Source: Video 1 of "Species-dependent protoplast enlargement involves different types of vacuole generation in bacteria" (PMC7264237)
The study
The authors block cell wall synthesis with penicillin so that wall-less bacteria grow to giant size without dividing normally. They compare Enterococcus faecalis (gram-positive) with Lelliottia amnigena (gram-negative), looking at their internal vacuoles and membrane properties, and test whether such cells can be used for microinjection.

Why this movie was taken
It records a microinjection trial on E. faecalis protoplasts (cells without wall or outer membrane) incubated for 96 h in Difco Marine Broth containing penicillin G. A solution of blue fluorescent protein (BFP) is delivered from a glass microinjection needle held in a micromanipulator; no holding pipette is used. Single panel, differential interference contrast microscopy, so BFP fluorescence is not shown. The paper calls the large rounded compartments inside these cells vacuoles. Scale bar 50 µm. No clock is printed and the frame interval is not stated.

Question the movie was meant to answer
How do an enlarged protoplast and its internal compartments respond when a needle delivers solution to it?

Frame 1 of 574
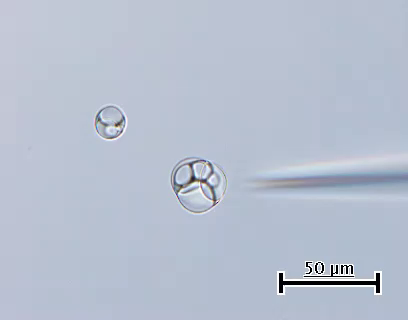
These Enterococcus faecalis cells are normally cocci about 1 µm across, held in shape by peptidoglycan that also carries their turgor. Penicillin G blocks the transpeptidases that cross-link that wall, so after 96 h the cells have kept making membrane and cytoplasm without dividing normally. The larger protoplast here is now about 28 µm wide and its neighbour about 16 µm. Only a plasma membrane bounds each one, so survival depends on osmotic balance with the salty marine broth and on a membrane whose lipids alone rupture at area strains of only 2–4%, unless stored membrane can be recruited (PMC8564416).

Most of the larger cell's volume belongs to several clear vacuoles pressed against one another like bubbles in a foam; E. faecalis makes the largest vacuoles of the species this laboratory has enlarged (PMC7582836). The cytoplasm is probably confined to the denser partitions and the junctions where they meet, and to a thin layer beneath the plasma membrane. The vacuoles bulge the outline slightly, which suggests that they, rather than a wall, set the cell's shape. The smaller cell has the same plan with fewer compartments.

The experiment asks whether these membranes can take a puncture and added fluid, and which compartment receives it. Both cells look intact now, and the needle lies beside the larger one, out of its focal plane and not touching it. This may not be an untouched cell: a companion clip shows what appears to be the same pair with a needle working on the larger protoplast, and it ends in a view much like this one.

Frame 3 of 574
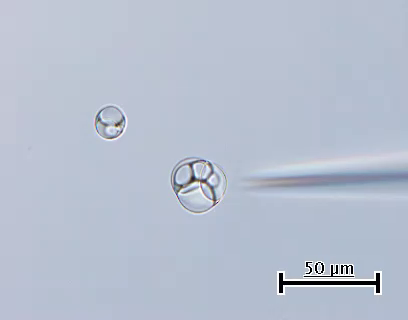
Neither protoplast has responded yet. The larger cell keeps its outline, and its vacuoles and the partitions between them hold the same arrangement, while the needle comes about 3 to 4 µm nearer, still out of focus and several micrometres short of the plasma membrane in this view.

The cell also stays where it was, with no dent or drift, so any flow pushed ahead of the needle or leaking from its tip is too weak to move or deform it visibly. That matters because nothing holds the cell on its far side: with no pipette bracing it, only its contact with the substrate, if it has one, and the drag of the medium can resist a push. The unchanged vacuoles give a baseline for judging later changes, though two frames are too brief to rule out slow swelling or rearrangement.

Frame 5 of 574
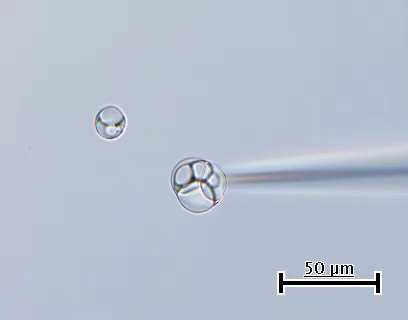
The larger protoplast still shows no mechanical response, even though the needle has advanced roughly 8 µm or more and its blurred tip now meets the cell's edge in projection. A fluid bilayer without a wall should dimple or let the unbraced cell slide if glass pressed on it. Instead the membrane facing the needle keeps its smooth curve, the cell holds its place, and every vacuole and partition stays as it was. The needle is therefore probably at a different height, most likely above the cell, and the apparent meeting is overlap rather than contact. A light touch that bends the membrane too little to see cannot be excluded.

On this side a large clear vacuole lies right against the cell surface, leaving no visible thickness of cytoplasm between. A needle entering here would probably cross the plasma membrane and then the vacuole membrane almost at once, so the vacuole could receive the solution instead of the cytoplasm.

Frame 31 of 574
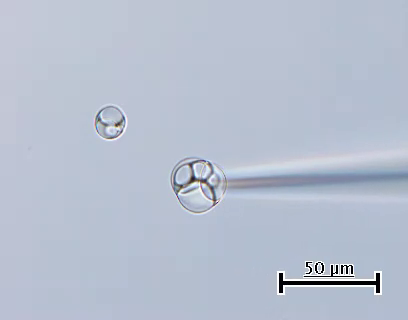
The larger protoplast remains at rest, and its lack of response now says more about contact. The needle has shifted sideways by about 2 to 3 µm, bringing its axis closer to the cell's midline, yet the nearby plasma membrane is neither dragged nor dented and the cell does not roll or slide. Glass pressing on or adhering to a fluid, wall-less membrane would probably have pulled it along, so this supports the earlier view that the tip lies at a different height and overlaps the cell edge only in projection.

The vacuoles also keep their sizes, and no partition between them breaks or shifts. The foam-like arrangement is therefore stable over this interval, with no visible fusion. Nor is there swelling or shrinkage to suggest that solution has entered the cell or that any leakage has upset its osmotic balance, although small volume changes would escape notice. The untouched neighbour is equally steady.

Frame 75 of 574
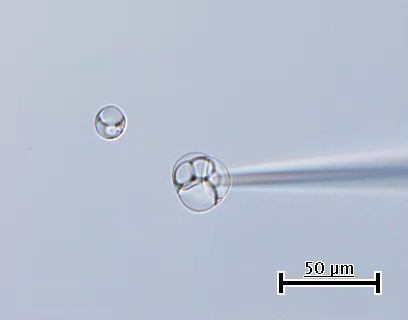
The larger protoplast now covers more area, which either pressing or filling by the needle could cause. Its outline is unchanged until about frame 40, then grows gradually from about 28 to 30 µm across and from 29 to 31 µm in the other direction. The neighbour keeps its size, which argues against an osmotic change throughout the medium. The earlier view that the needle merely overlapped the cell is now doubtful: the still-blurred tip may already have entered the cell or be bearing down on it from above.

The expansion is uneven. The needle-facing side and the adjoining rim move outward, and the notch between their lobes smooths into one arc, while the vacuoles on the far side change little. If this is filling, fluid is collecting in the needle-facing vacuole or a peripheral space connected to it. The projected area rises by about 11%, and the two explanations ask very different things of the membrane. A sphere flattened at constant volume can spread that much with less than 1% extra surface, within what a bilayer can stretch, whereas swelling evenly would need about 11% more membrane from slack or folds. No partition visibly breaks.

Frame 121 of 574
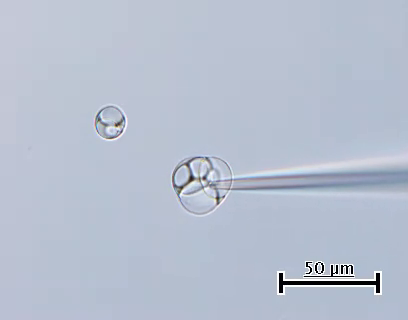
The larger protoplast is now being deformed by the needle but stays intact. The tip comes into focus with the internal partitions and lies about 11 µm inside the outline, near their central junction, so it is probably inside the cell or indenting its membrane at that height. As the needle came in, the whole cell shifted about 1 µm away around frame 99 and then returned while its neighbour stayed still, which fits a push followed by release, perhaps at puncture. The outline shrank slightly during that shift and spread again as the tip came into focus, so its area is following the needle's handling.

The needle-facing compartment has rounded into a distinct lobe whose inner boundary overlaps the older partitions, and the upper rim has drawn down. The cell is only about 1 to 1.5 µm wider and slightly shorter than at frame 75, so contents were mostly redistributed, not clearly added. It still covers some 13–16% more area than at the start, which pressing or early filling could explain. The plasma membrane stays smooth where the shaft crosses it and the other vacuoles persist, consistent with a fluid bilayer sealing around glass, though overlap in height is still possible.

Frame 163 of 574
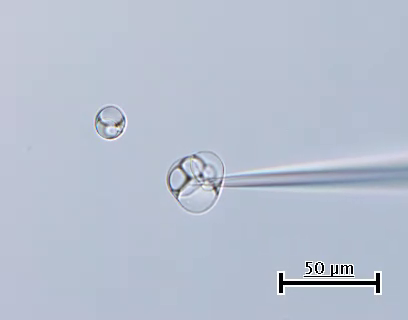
The larger protoplast gives way to the needle by reshaping and sliding, with no visible rupture. The tip first goes about 8 µm deeper within a few frames, by about frame 127, while the far side of the cell stays where it was. The needle-facing lobe then bulges sideways, reopening the notch at the upper rim, and the whole cell creeps about 3 to 4 µm away from the needle while its neighbour stays still. It becomes about 1 to 2 µm narrower and nearly 2 µm longer at right angles to the needle, with nearly unchanged projected area, so its contents are probably being displaced, with no clear gain of injected fluid.

The tip now lies roughly 17 µm inside the outline, beyond the central partitions. The slide shows that some membrane resists or grips the glass, but the deep advance with the cell standing still means the needle slipped through or past the cell. The main vacuoles and partitions persist, so the tip may be passing above them or pushing them into folds; penetration of a vacuole is not established. A rounded compartment inside the lobe looks clearer, which could be a change of focus.

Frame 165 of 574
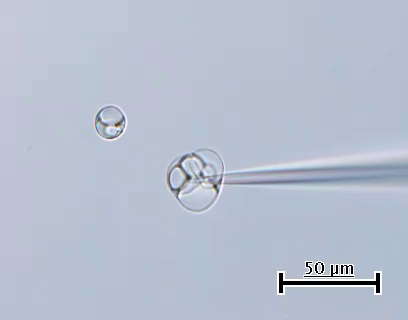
The larger protoplast is now mechanically coupled to the needle. As the glass shifts sideways by about 1 to 1.5 µm, almost all of it in one frame step, the cell moves the same way in that same step while its neighbour stays still. In frame 31 a larger sideways shift moved nothing, so the comparison weakens the idea that needle and cell merely overlap at different heights. It does not show whether the tip has pierced the plasma membrane or is pressing a deep, gripping fold of it inward.

The cell does not move as a rigid body. The needle-facing lobe rises about 1.1 µm, the opposite rim about 0.7 µm, and the vacuole on the far side probably less, as expected if soft compartments pass on the force while substrate contact or drag holds the rest back. Every main vacuole and partition persists, and the outline gains almost no area, so there is still no sign of fluid delivery or leakage.

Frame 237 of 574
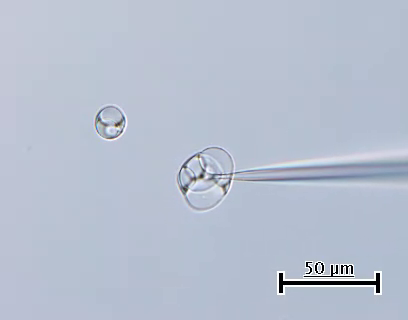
The larger protoplast is now being pulled, which reveals a grip that pushing alone could not show. It first follows the needle about 2 µm further sideways, lengthening by nearly 1 µm as the lobe leads and the opposite rim lags, and then comes back. Near frame 203 it begins a quick move of about 4.5 µm toward the needle's base, finished in some ten frames, and then stays there, while its neighbour remains still. The needle tip draws back at the same time, and probably further than the cell moves, so the membrane partly slips along the glass. Pressure on a dimple would not drag the cell backward, so plasma membrane is probably adhering to the shaft or sealed around it. That fits penetration but does not prove it, since a deep fold stuck to the glass could pull too.

The compartments change appearance in the same move: the far-side vacuole narrows, the central junction shifts, and a large rounded boundary becomes clear across the middle. Because the outline tilts with little change in area, the cell has probably rolled or been sheared, showing the partitions from a new angle. Partition rearrangement remains possible, but neither fusion nor fluid delivery is established.

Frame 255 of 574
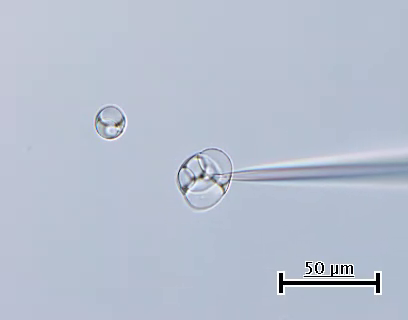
The larger protoplast draws in slightly after the pull and then holds. Its needle-facing lobe recedes by roughly 1 µm along the outer and upper rim, gradually over about a dozen frames, while the far-side membrane and its vacuole stay in place and the neighbour does not change. The projected area falls by about 4–5%. The glass inside the lobe fades from focus over the same frames, so it is probably lifting and pressing less. The partition running from the central junction to the lower rim on the needle side looks straighter and more continuous afterward, so the lobe's boundary and the internal membranes probably moved together as the force eased.

This inward movement is the opposite of what filling the lobe would produce, so injection is still not evident. Easing of pressure on a flattened cell explains the smaller outline most simply; a slight tilt could also do it, and minor fluid loss cannot be excluded. The shape is steady over the last few frames with the glass still in place, which gives no support to continuing leakage. The main compartments persist, showing no visible fusion or collapse.

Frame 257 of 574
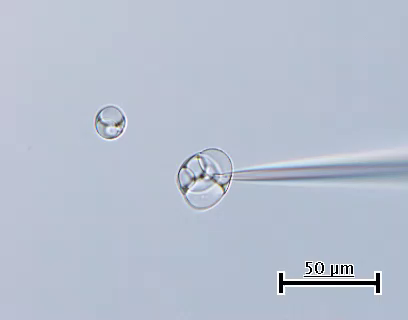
The larger protoplast does not visibly change over these two frames. Its outline, the needle-facing lobe, the far-side vacuole and the partitions meeting at the central junction all hold position, and the glass stays still across the cell edge. The small inward adjustment of the lobe has therefore stopped, which fits a brief mechanical shift better than continuing fluid loss.

With the needle at rest, the membranes are probably near force balance around it. The plasma membrane shows no tear and the vacuoles neither fill nor empty, so there is still no visible sign that solution is being delivered. The interval is too short to exclude a slow or very small flow, and it does not settle whether the tip lies inside a compartment or in a fold of membrane pressed inward.

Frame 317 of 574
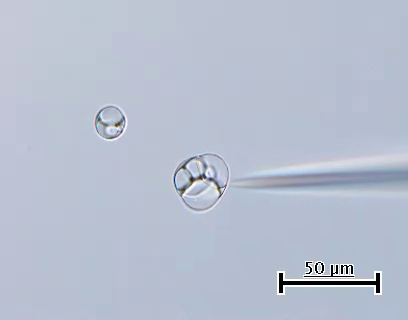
The larger protoplast is losing its grip on the needle and stays intact. The glass gradually defocuses and the tip that lay well inside the outline ends blurred just beyond the cell edge, so it has been lifted and drawn out. Where the tip had been, a small oval outline about 3 by 4 µm stands out by frames 270–290, joined to the cell edge by a thin line. It then shrinks and merges into the nearby partition by about frame 303. This is probably a pocket or sleeve of membrane that the glass had pushed inward, relaxing once unsupported, though a small drop of released solution dispersing could look alike.

Unlike the earlier pull, the withdrawal does not drag the cell along: it creeps about 2 µm the other way, mostly late, perhaps from elastic recoil, rolling or flow from the tip. The needle-facing lobe sinks by nearly 3 µm and the outline becomes rounder, about 29 by 30 µm, as tension in a fluid membrane would favour. The projected area falls by a further 5%, so the spreading seen since frame 75 is mostly undone as the needle leaves; that fits release from pressing, though minor fluid loss cannot be excluded. No vacuole collapses, and the main partitions persist as a fan above the large lower vacuole. Lasting uptake of solution is not evident.

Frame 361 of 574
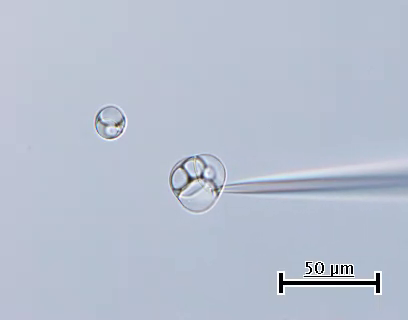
The larger protoplast is being engaged by the needle again and yields by sliding. It creeps about 2 µm away from the glass, gradually, while its neighbour stays still. Meanwhile the shaft sharpens as it comes down toward the cell's focal plane. The drift starts before the shaft is sharp, so early contact or flow from the tip could drive it. The release inferred at frame 317 was therefore temporary, a repositioning of the needle.

The shaft is still a few micrometres wide where it meets the membrane, and fine lines continue inward beside the needle-side partition. The tip probably lies just inside the outline, in the cell or in a pushed-in fold. The cell stays about 29 by 30 µm and the vacuoles remain separate, so neither filling nor leakage is evident. A fine arc now runs from the upper rim to the central junction, and the small oval compartment looks larger; slight rolling or a focus shift could explain both, though local membrane rearrangement is possible.

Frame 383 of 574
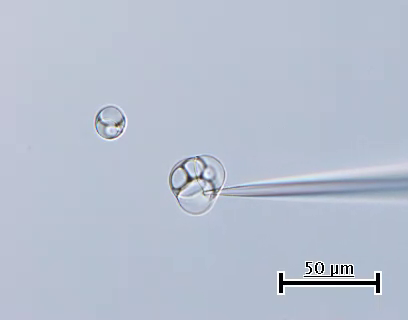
The larger protoplast is now bending around a needle tip that has come down into the plane of its internal partitions. The tip sharpens gradually and resolves about 9 µm inside the outline, on the border between the large lower vacuole and the compartments above it. This firms up the frame 361 view that the glass was engaging the cell again.

The cell no longer slides. Instead the lower vacuole bulges about 1 µm outward, steadily over the interval, and its free surface becomes more sharply curved, while notches deepen where its border meets the plasma membrane, including beside the glass. The needle also shifts slightly toward this vacuole, so it is probably pressing on the partition and squeezing the contents into a rounder lobe. Filling from the tip would also make it bulge, but the whole outline gains no area, so added volume is not evident.

The fine membrane line from the upper rim, the inner boundary of the needle-facing lobe, now runs to the tip, perhaps drawn there by it. No compartment fuses or collapses, and the tip could still lie in a deep fold of membrane.

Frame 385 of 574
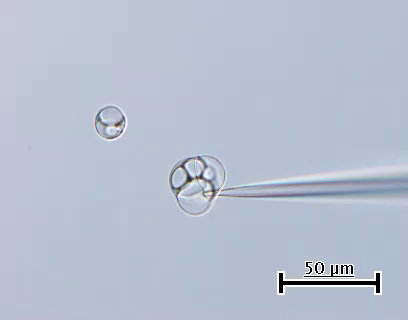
The larger protoplast largely holds the shape it took under the needle, and the local change is small. The glass shifts by less than 1 µm toward the large lower vacuole. The fine membrane line from the upper rim still ends at the tip, which fits membrane caught on or pressed by the glass. The partition beside the tip looks straighter and more continuous, but the whole picture is refreshed at this frame, so this may not be a change in the membrane.

The lower vacuole's outer rim moves out by a further 0.3 µm or so, continuing the slow bulge, while the vacuole becomes no wider and the far-side compartments and the neighbouring cell stay put. A slightly deeper push by the glass explains this as well as a trickle of solution would, and two frames are too brief to separate them. The plasma membrane remains smooth around the shaft with no collapse, but whether the tip is within a compartment or in an indented fold is still unresolved.

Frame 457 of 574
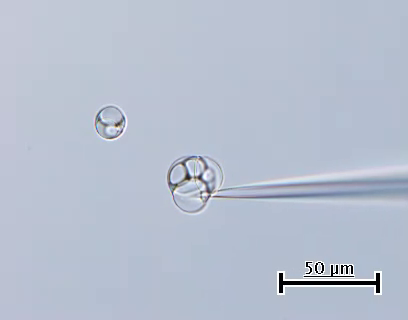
The larger protoplast yields slightly to the needle early in the interval, then settles with the glass still in place. As the shaft shifts about 1 µm toward the large lower vacuole, the cell slides about 1 µm away from the needle, mostly by frame 409, while its neighbour stays still. The vacuole's outer rim then draws in slowly by about 1 µm, undoing most of its earlier bulge, so this compartment is not visibly filling.

At the tip, beside the notch in the plasma membrane, a small rounded outline a few micrometres across becomes distinct and then persists without clearly growing. The inner boundary of the needle-facing lobe runs straight to it, as if tented by the glass. It may be a pocket of membrane pushed in around the glass, as at the first withdrawal, which would favour indentation over clean entry into the lower vacuole. A small droplet of solution enclosed by membrane, or a shift of the tip into focus, could look similar.

The other vacuoles and their partitions persist, with no fusion or collapse. The later steadiness suggests that membrane tension and the needle's push are again balanced, with no sign of sustained leakage.

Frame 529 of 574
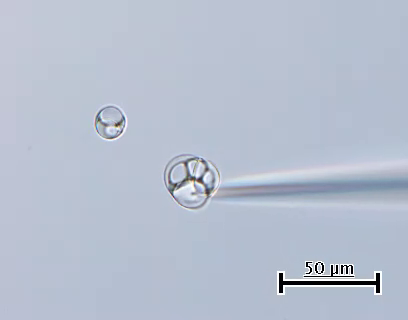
The larger protoplast rolls or shears slightly as the needle lifts, and stays sealed. It holds still until about frame 491. Then the glass gradually defocuses and the outer membrane shifts about 1.5 to 2 µm away from it, while the packed vacuoles hardly move and the neighbour stays put. The thin outer rim therefore comes to stand clear of the far-side vacuole as a crescent, while the matching crescent on the needle side narrows. Vacuoles and outer membrane have moved relative to each other, probably by rolling, though fluid moving through a peripheral space could do the same.

The lower vacuole draws in by about 2 µm and its far-side notch smooths, as expected when pressing stops. The small rounded outline at the tip fades as the glass lifts, leaving a short dark streak inside the lower vacuole. By the end the inner boundary of the needle-facing lobe is drawn down to a point beside that streak, like a tent. Membrane that the glass had pushed in would look like this once only partly released, but defocus could also hide a droplet. Projected area falls by only a few percent and the main partitions persist, so neither lasting filling nor marked leakage is evident.

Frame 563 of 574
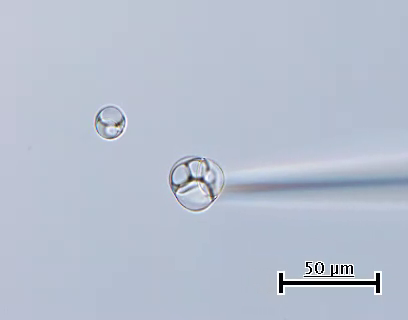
The larger protoplast follows the needle as it withdraws, and stays sealed. The glass blurs further, and its tip ends up just outside the cell edge, while the outer membrane moves about 2 to 2.5 µm after it, mostly early, and the neighbour stays still. At frame 317 release sent the cell the other way, so here membrane adhering to the glass, or an unseen thin tether, is probably pulling it. Flow drawn along by the retreating needle could do the same.

The internal shift of frame 529 reverses: the crescent beside the far-side vacuole narrows while the needle-side one widens. The vacuoles travel only about 1 µm, less than half as far as the outline, so the cell probably rolled back, although fluid moving through a peripheral space remains possible.

The tented boundary of the needle-facing lobe retracts from its point and regains a smooth arc, the streak in the lower vacuole fades, and the needle-side partition becomes a continuous line. This is how a pushed-in fold would relax, and it leaves no enclosed drop behind. The main vacuoles persist and the projected area barely changes. The cell thus survives repeated manipulation, but lasting uptake or entry into a particular compartment remains unproven.

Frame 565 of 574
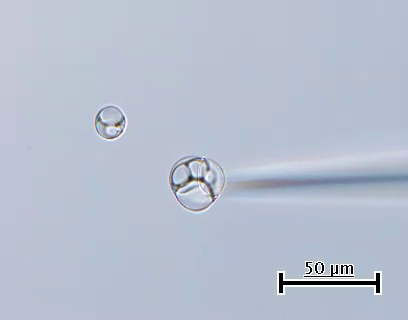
The larger protoplast now seems largely free of the needle. The blurred glass shifts sideways by about 1.5 to 2 µm and retreats about 6 µm further, in two similar steps, but the cell body does not follow. At frame 165 a comparable sideways shift carried the cell along, so the strong grip of that stage has gone. The needle-side rim may extend outward by less than 0.5 µm, which is too little to establish a remaining pull. A membrane tether too thin to see could still connect them, since other work shows that fluid bilayers can draw out such tethers under small forces, but it would have to be too weak to move the cell.

The vacuoles, their partitions and the smooth outline are unchanged, with no collapse as the glass leaves. The membrane is therefore intact or has resealed, though this brief view cannot exclude slow leakage or show whether any BFP solution remained inside.

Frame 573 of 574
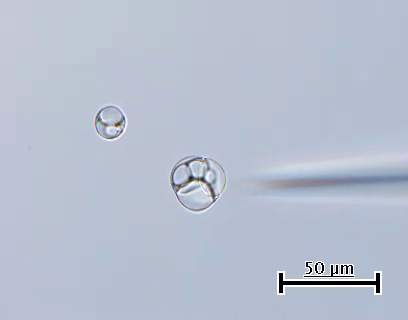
The larger protoplast is left intact as the needle clears it. The blurred tip retreats roughly 16 µm at a steady pace, opening a visible gap, while the whole cell creeps only about 0.5 µm in the same direction and its neighbour stays still. Such a weak, trailing motion fits medium drawn along behind the glass, or a tether too thin to see. The needle-side membrane forms no point or stalk, so the strong grip of the earlier pull is gone.

The cell is now about 28 by 29 µm, with a projected area within about 1% of the first frame, so neither lasting filling nor lasting loss shows in the outline. Its main vacuoles remain separate, and the partitions hold their arrangement. This wall-less membrane and its foam-like interior therefore withstood repeated pressing, dragging and withdrawal, either by resealing or because the glass only indented them. A small injected volume would be invisible here, so BFP delivery, and which compartment might have received it, would need the fluorescence channel.

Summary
Penicillin blocks wall cross-linking, so this *E. faecalis* protoplast grew into a giant cell bounded by a fluid plasma membrane and packed with vacuoles like a foam. Times are frame numbers because no interval is given. A companion clip shows what is probably the same cell being probed beforehand. Here the cell did not respond visibly until after frame 31. By frame 75 its projected area had risen about 11%, and it stayed roughly 10–20% above the start until about 237. At 121–163 the tip went 11–17 µm inside the outline, the needle-facing lobe deformed, and the unbraced cell slid. At 165 and by 213 the cell followed the glass sideways and backward, so its membrane was gripping or sealed around it. From about 240 to 317 the glass lifted out, the extra area was mostly lost, and a small oval pocket at the tip site disappeared into a partition. A second engagement at 361–491 bulged the lower vacuole, which later drew in, and tented a lobe boundary toward the tip. That tent relaxed by 556. The needle was clear by 573, leaving the cell at 28 by 29 µm, within about 1% of its first area, with its main vacuoles separate. The neighbour stayed unchanged throughout.

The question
The movie answers this partly. It clearly shows the mechanical response: the protoplast spreads, slides, follows the glass and recovers without visible rupture, vacuole fusion or collapse (frames 121, 163, 237, 385, 573). It does not establish a response to delivered solution. The enlargement began under the needle and unwound as the needle left, which fits flattening better than retained fluid. The lower vacuole's bulge at 383–385 mostly reversed by 457. For comparison, in a companion recording of a wall-less *L. amnigena* cell in which the authors report a fluorescent vacuole-like structure being generated, a clear compartment beside the needle widens steadily by about 40%; nothing like that happens here. The pockets seen at 270–290 and 409–529 favour indented membrane, at least at those moments. Whether the tip ever pierced the membrane, and which compartment received any BFP, remain unresolved without fluorescence.

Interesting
First, the vacuole arrangement looked very different at 257 yet nearly matched its starting pattern at 573. The partitions may resist rearrangement, with the apparent changes coming from rolling: at 491–563 the outer membrane moved against the vacuoles and back again. I am confident of the recovery, less so of its cause. Confocal stacks with a membrane dye during controlled indentation would separate rolling from neighbour exchange.

Second, a thin membrane arc crosses the dense partitions. Its lower end meets the tip at 383–457 and is left as a tent at 523–540 before springing back. The needle-facing lobe is probably a separate, overlapping compartment whose boundary the glass was pushing on. Confidence is moderate. Mature vacuoles are reported not to connect with the plasma membrane (PMC7582836); cytoplasmic and membrane labels, plus a medium-borne dye, would show whether this lobe is one of them.

Third, the projected area rose by over 10% and fell back without visible rupture. Flattening could do this with less than 1% extra membrane, whereas filling would need slack or reserves, since lipid membranes without reserves rupture at 2–4% strain (PMC8564416). I favour flattening with moderate confidence. Three-dimensional imaging would measure true surface area and volume, and micropipette aspiration would measure tension and available reserve.

